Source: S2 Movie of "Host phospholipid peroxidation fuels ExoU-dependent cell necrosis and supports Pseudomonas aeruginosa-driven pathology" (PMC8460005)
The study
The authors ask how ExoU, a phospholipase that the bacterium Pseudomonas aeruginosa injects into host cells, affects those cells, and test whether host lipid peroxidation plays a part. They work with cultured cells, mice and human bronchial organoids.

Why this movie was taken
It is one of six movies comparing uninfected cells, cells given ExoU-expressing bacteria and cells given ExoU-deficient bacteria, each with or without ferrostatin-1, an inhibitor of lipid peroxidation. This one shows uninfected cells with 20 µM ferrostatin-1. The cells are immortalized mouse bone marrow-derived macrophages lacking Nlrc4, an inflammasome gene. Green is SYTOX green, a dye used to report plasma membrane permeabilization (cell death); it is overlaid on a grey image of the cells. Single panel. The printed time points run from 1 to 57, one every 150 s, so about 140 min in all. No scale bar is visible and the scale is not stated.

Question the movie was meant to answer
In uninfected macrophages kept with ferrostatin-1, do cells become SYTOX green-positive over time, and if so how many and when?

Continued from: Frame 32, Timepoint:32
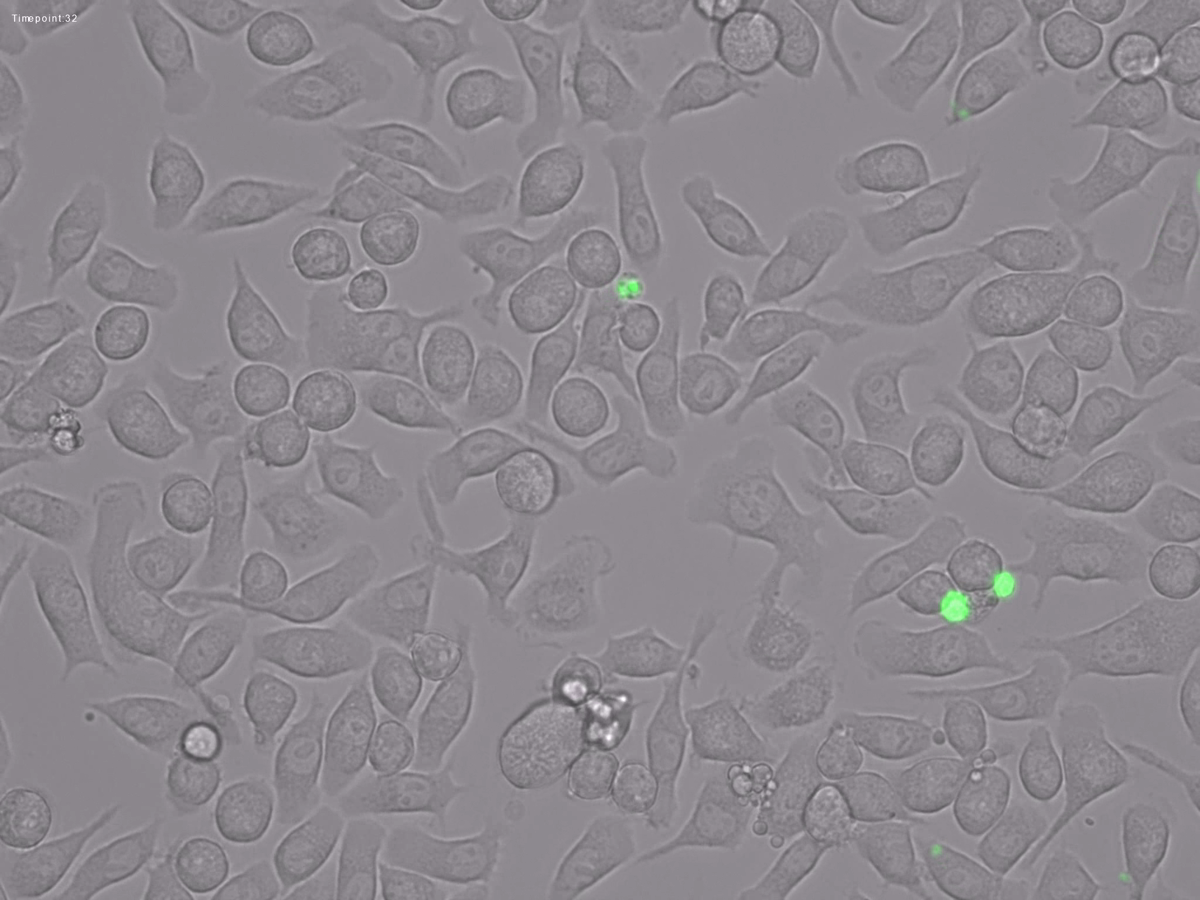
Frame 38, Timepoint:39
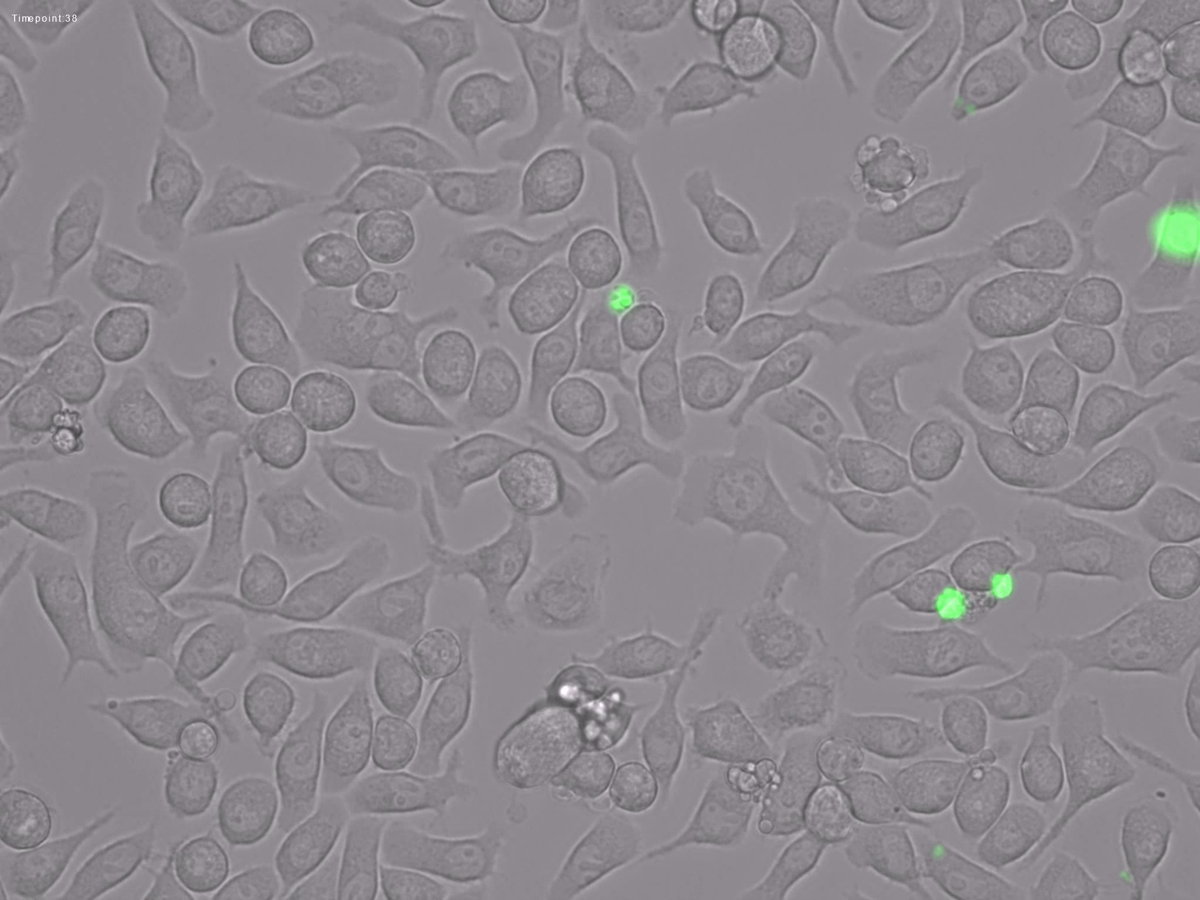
A resident macrophage now appears to begin dying, but with its plasma membrane still sealed. The smooth oval cell above a spread neighbour in the upper right is unchanged through timepoint 37. By the printed timepoint 38 (92.5 min) it has contracted into a dark centre ringed by blebs. Blebbing this abrupt and extensive fits apoptotic execution, in which, in other cells, caspase cleavage of ROCK1 is needed for forceful contraction and membrane blebbing (PMC8087448). Reversible blebbing remains possible after one frame. SYTOX green stays out, so this is not yet a permeabilization count. It does suggest how the sealed, grape-like clusters seen elsewhere could arise.

No further resident cell admits dye. The right-margin corpse repeatedly leaves and re-enters, again exposing an unstained macrophage beneath. In the lower left, the refractile body dulls by timepoint 35 as it comes down from the top of a macrophage into the gap beside it, so much of this change is probably one of focus. It remains a smooth, sharply outlined sphere smaller than its neighbours, unlike the bodies that turned granular as they became leaky, and is best read as a shrunken cell whose membrane still holds.

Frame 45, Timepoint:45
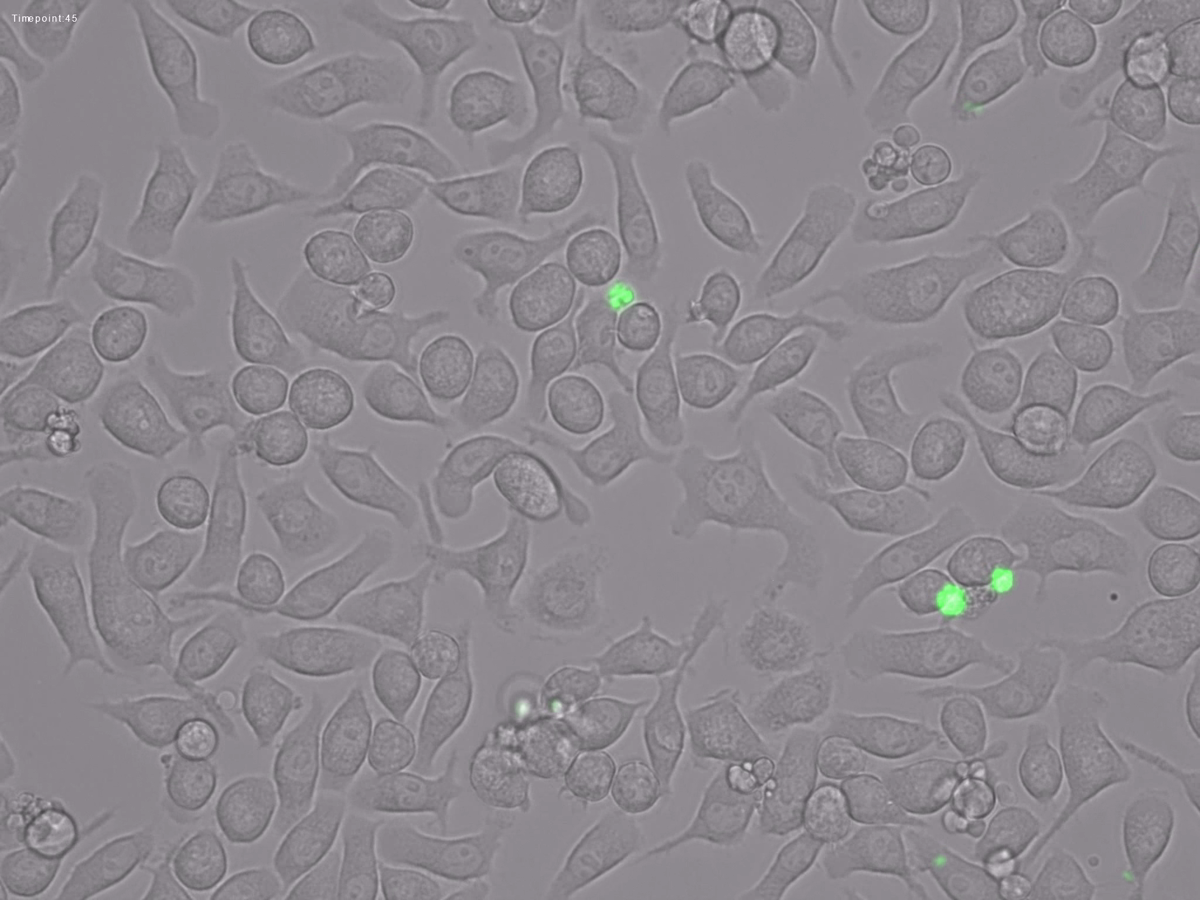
Several macrophages now undergo shape collapse typical of apoptosis, yet with their membranes still sealed. The blebbed cell in the upper right does not recover. From timepoint 40 it is one larger smooth sphere beside a grape-like cluster, and at timepoint 45 (110 min) all of these parts still exclude SYTOX green, which makes reversible blebbing unlikely and supports apoptotic fragmentation. A round cell at the lower left blebs from about timepoint 39 and separates in the same way; another at the lower right becomes a cluster of spheres between timepoints 43 and 44. Both stay dye-negative.

The giant round cell behaves differently and probably divides. Already longer than wide, it roughens and blebs at one end at timepoint 39, and by timepoint 40 it has parted into two ruffled, dye-negative bodies of similar size. Elongation followed by a near-equal split fits cytokinesis of a large, possibly polyploid cell, since dividing cells also bleb; apoptotic break-up, which gives many small spheres in the neighbouring cells, fits less well. Chromosomes are not visible. Two bodies in the adjoining refractile clump show faint signal at timepoint 45, probably early dye entry into debris.

No full-sized resident cell has clearly become permeable, so SYTOX counts miss this early-stage death. It occurs despite ferrostatin-1, consistent with apoptosis not needing lipid peroxidation, but its cause is unknown.

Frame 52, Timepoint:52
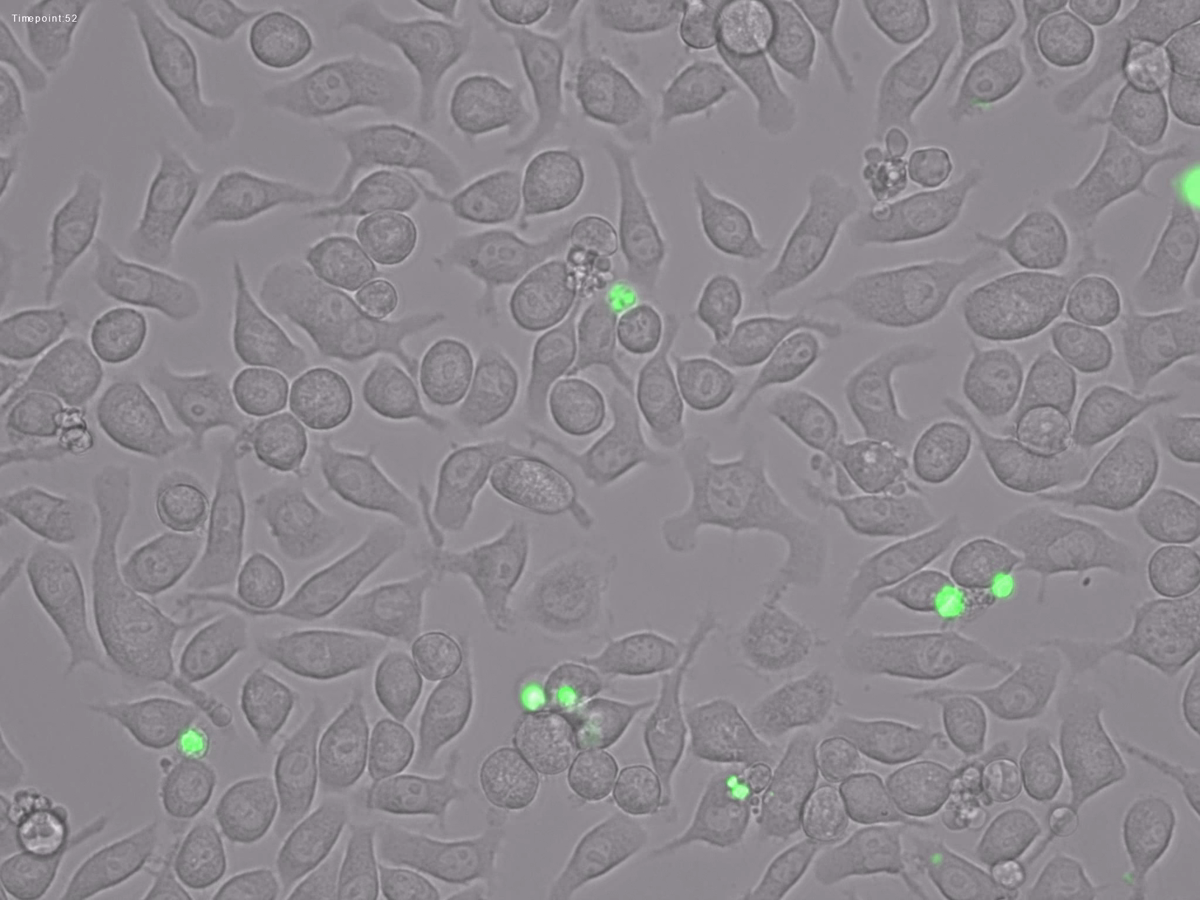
Sealed, long-standing remains are now losing their membrane barrier, so the background SYTOX count rises. In the refractile clump beside the former giant cell, two compact bodies stain clearly by timepoint 46 (112.5 min), confirming early dye entry. At the lower left, the small refractile cell that rolled over a macrophage earlier and stayed a smooth sphere turns granular with a trace of dye at timepoint 46, stains clearly at 47 and is bright by 49. At the lower centre, part of a grape-like cluster that has been sealed since filming began lights as separate specks at timepoint 51 (125 min). Late leakage of already shrunken or fragmented bodies fits secondary necrosis, which ferrostatin-1 would not necessarily stop; the initial trigger remains unknown.

A weaker, diffuse signal also grows from timepoint 47 within the outline of the macrophage that carried refractile fragments from the clump. Its own nucleus stays unstained, so the dye probably marks debris that it has engulfed or that lies against it; which of these is unresolved.

New cells meanwhile change shape without staining: a round macrophage in the central cluster blebs from timepoint 49 and is grape-like by 52, and one right of centre abruptly blebs at 52, too recently to call irreversible. The fragmented upper-right and lower-right cells still exclude dye.

The giant cell's products round into two smooth, intact, dye-negative cells, each roughly three-quarters of its diameter, which further favours division into two. The returning right-margin glow is probably the floating corpse.

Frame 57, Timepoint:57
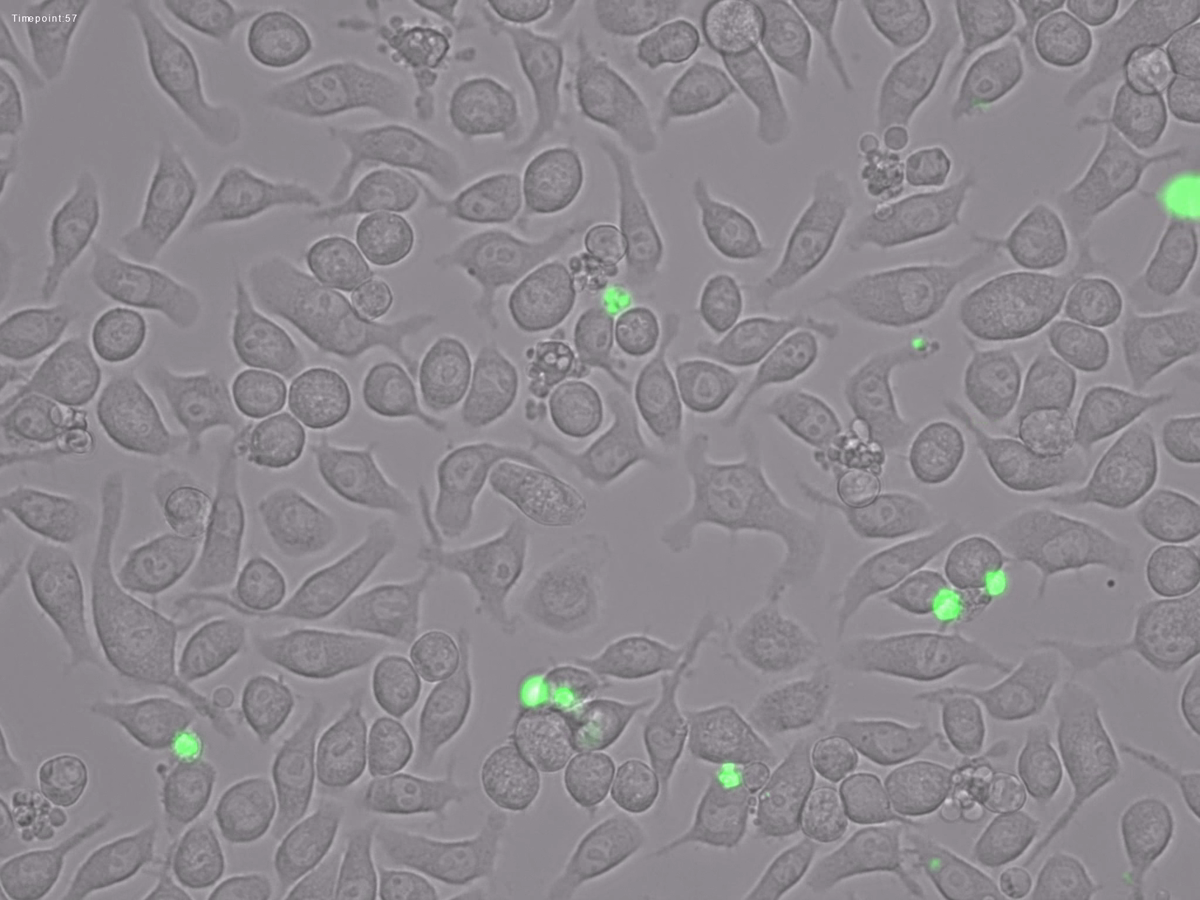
Macrophages keep entering apoptosis-like collapse in these last 12.5 min, but none of the newly collapsing cells loses its membrane barrier. The cell right of centre that blebbed at timepoint 52 does not recover: it contracts inside a ring of blebs at 53 and is a cluster of spheres by 55. A slender cell in the central cluster fragments by 55, and a spread cell near the upper margin shrinks into a blebbed core by 56. All three exclude SYTOX green, so the dye lags behind cell death. The rapid break-up probably reflects caspase-driven actomyosin contraction, untested here.

The bright speck near a spread macrophage at timepoint 57 hops between positions in successive frames, so it is probably drifting DNA debris.

By 140 min, about six small bodies have become newly stained, mostly shrunken or fragmented remains, among well over a hundred cells. Background permeabilization is therefore low and mostly late, consistent with secondary necrosis; without the untreated control, this movie cannot show whether ferrostatin-1 changes it.

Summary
Intact macrophages exclude SYTOX green; the dye marks nucleic acid only after the plasma membrane becomes permeable. Ferrostatin-1 blocks lipid peroxidation, one route to that failure, but not necessarily others. Most of the well over one hundred cells stayed sealed, crawling, rounding and respreading throughout. One compact body was stained at the start. Its shrunken partner became permeable at timepoints 9–10 (20–22.5 min), and a small sphere fragmented and stained at timepoints 29–30 (70–72.5 min). From timepoint 38 (92.5 min), full-sized cells began collapsing into blebs and spheres, as in apoptosis, without admitting dye; more followed until the end. Between timepoints 46 and 51 (112.5–125 min), bodies stained in three places: a refractile clump, a small refractile sphere and a grape-like cluster. All three had been present and sealed since the first frame, so this was probably secondary necrosis of old apoptotic remains. The population therefore shows two separable steps: shape collapse first, and membrane failure later, if at all. The large signal at the right margin was probably a floating corpse.

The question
Yes, but few. About six small bodies became newly SYTOX-positive in 140 min, roughly 5% or less of the cells if each counts as one: one by timepoint 10, one at 30, two by 46, one at 46–49 and one cluster at 51. Frames 1, 15, 39 and 57 show the rise. None was clearly a healthy, full-sized macrophage that stained abruptly. The count is approximate because fragments, drifting specks, the margin corpse and a weak diffuse signal over one macrophage from timepoint 47 can be mistaken for cells. The movie answers its descriptive question clearly for low, mostly late staining, but only partly for exact number. On its own it cannot show what ferrostatin-1 changes, nor anything about ExoU. In the paper's untreated movie (S1), three bodies stain newly over the same time, so background staining is low with or without the inhibitor; with one field each, the difference between three and six means little. Where ExoU-expressing bacteria were added without inhibitor (S3), about 39 sizeable stained objects are present by the end.

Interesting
First, at least seven cells collapsed from about 92 min onward yet still excluded dye at the end; the upper-right cell did so for 47.5 min. SYTOX therefore undercounts dying cells. At least four cells in the untreated movie collapse in the same way, from timepoints 38–40, so ferrostatin-1 is unlikely to be the cause. I am confident of the lag, moderately confident of apoptosis, and unsure of its trigger, which could be illumination or culture stress. Annexin V, a caspase-3/7 reporter, a caspase inhibitor, and a dark control would test this.

Second, the giant cell lengthened and parted near timepoints 39–40 into two similar bodies, which rounded into smooth, dye-negative cells. Delayed division of a polyploid cell is likely but not certain, because no chromosomes are visible. Another large granular cell rounded abruptly at timepoint 3 but was still single and elongated at the end. A live DNA dye and longer tracking would show whether each product has a nucleus and survives.

Third, a living macrophage touched two dead bodies for most of the movie without visible engulfment, whereas another, beside the former giant cell, may hold stained debris within its outline while its nucleus stays dark. Clearance may be slow or selective in these cells; this is tentative, because overlap and uptake look alike here. Feeding pH-sensitive-dye-labelled apoptotic cells, with and without ferrostatin-1, would measure uptake.

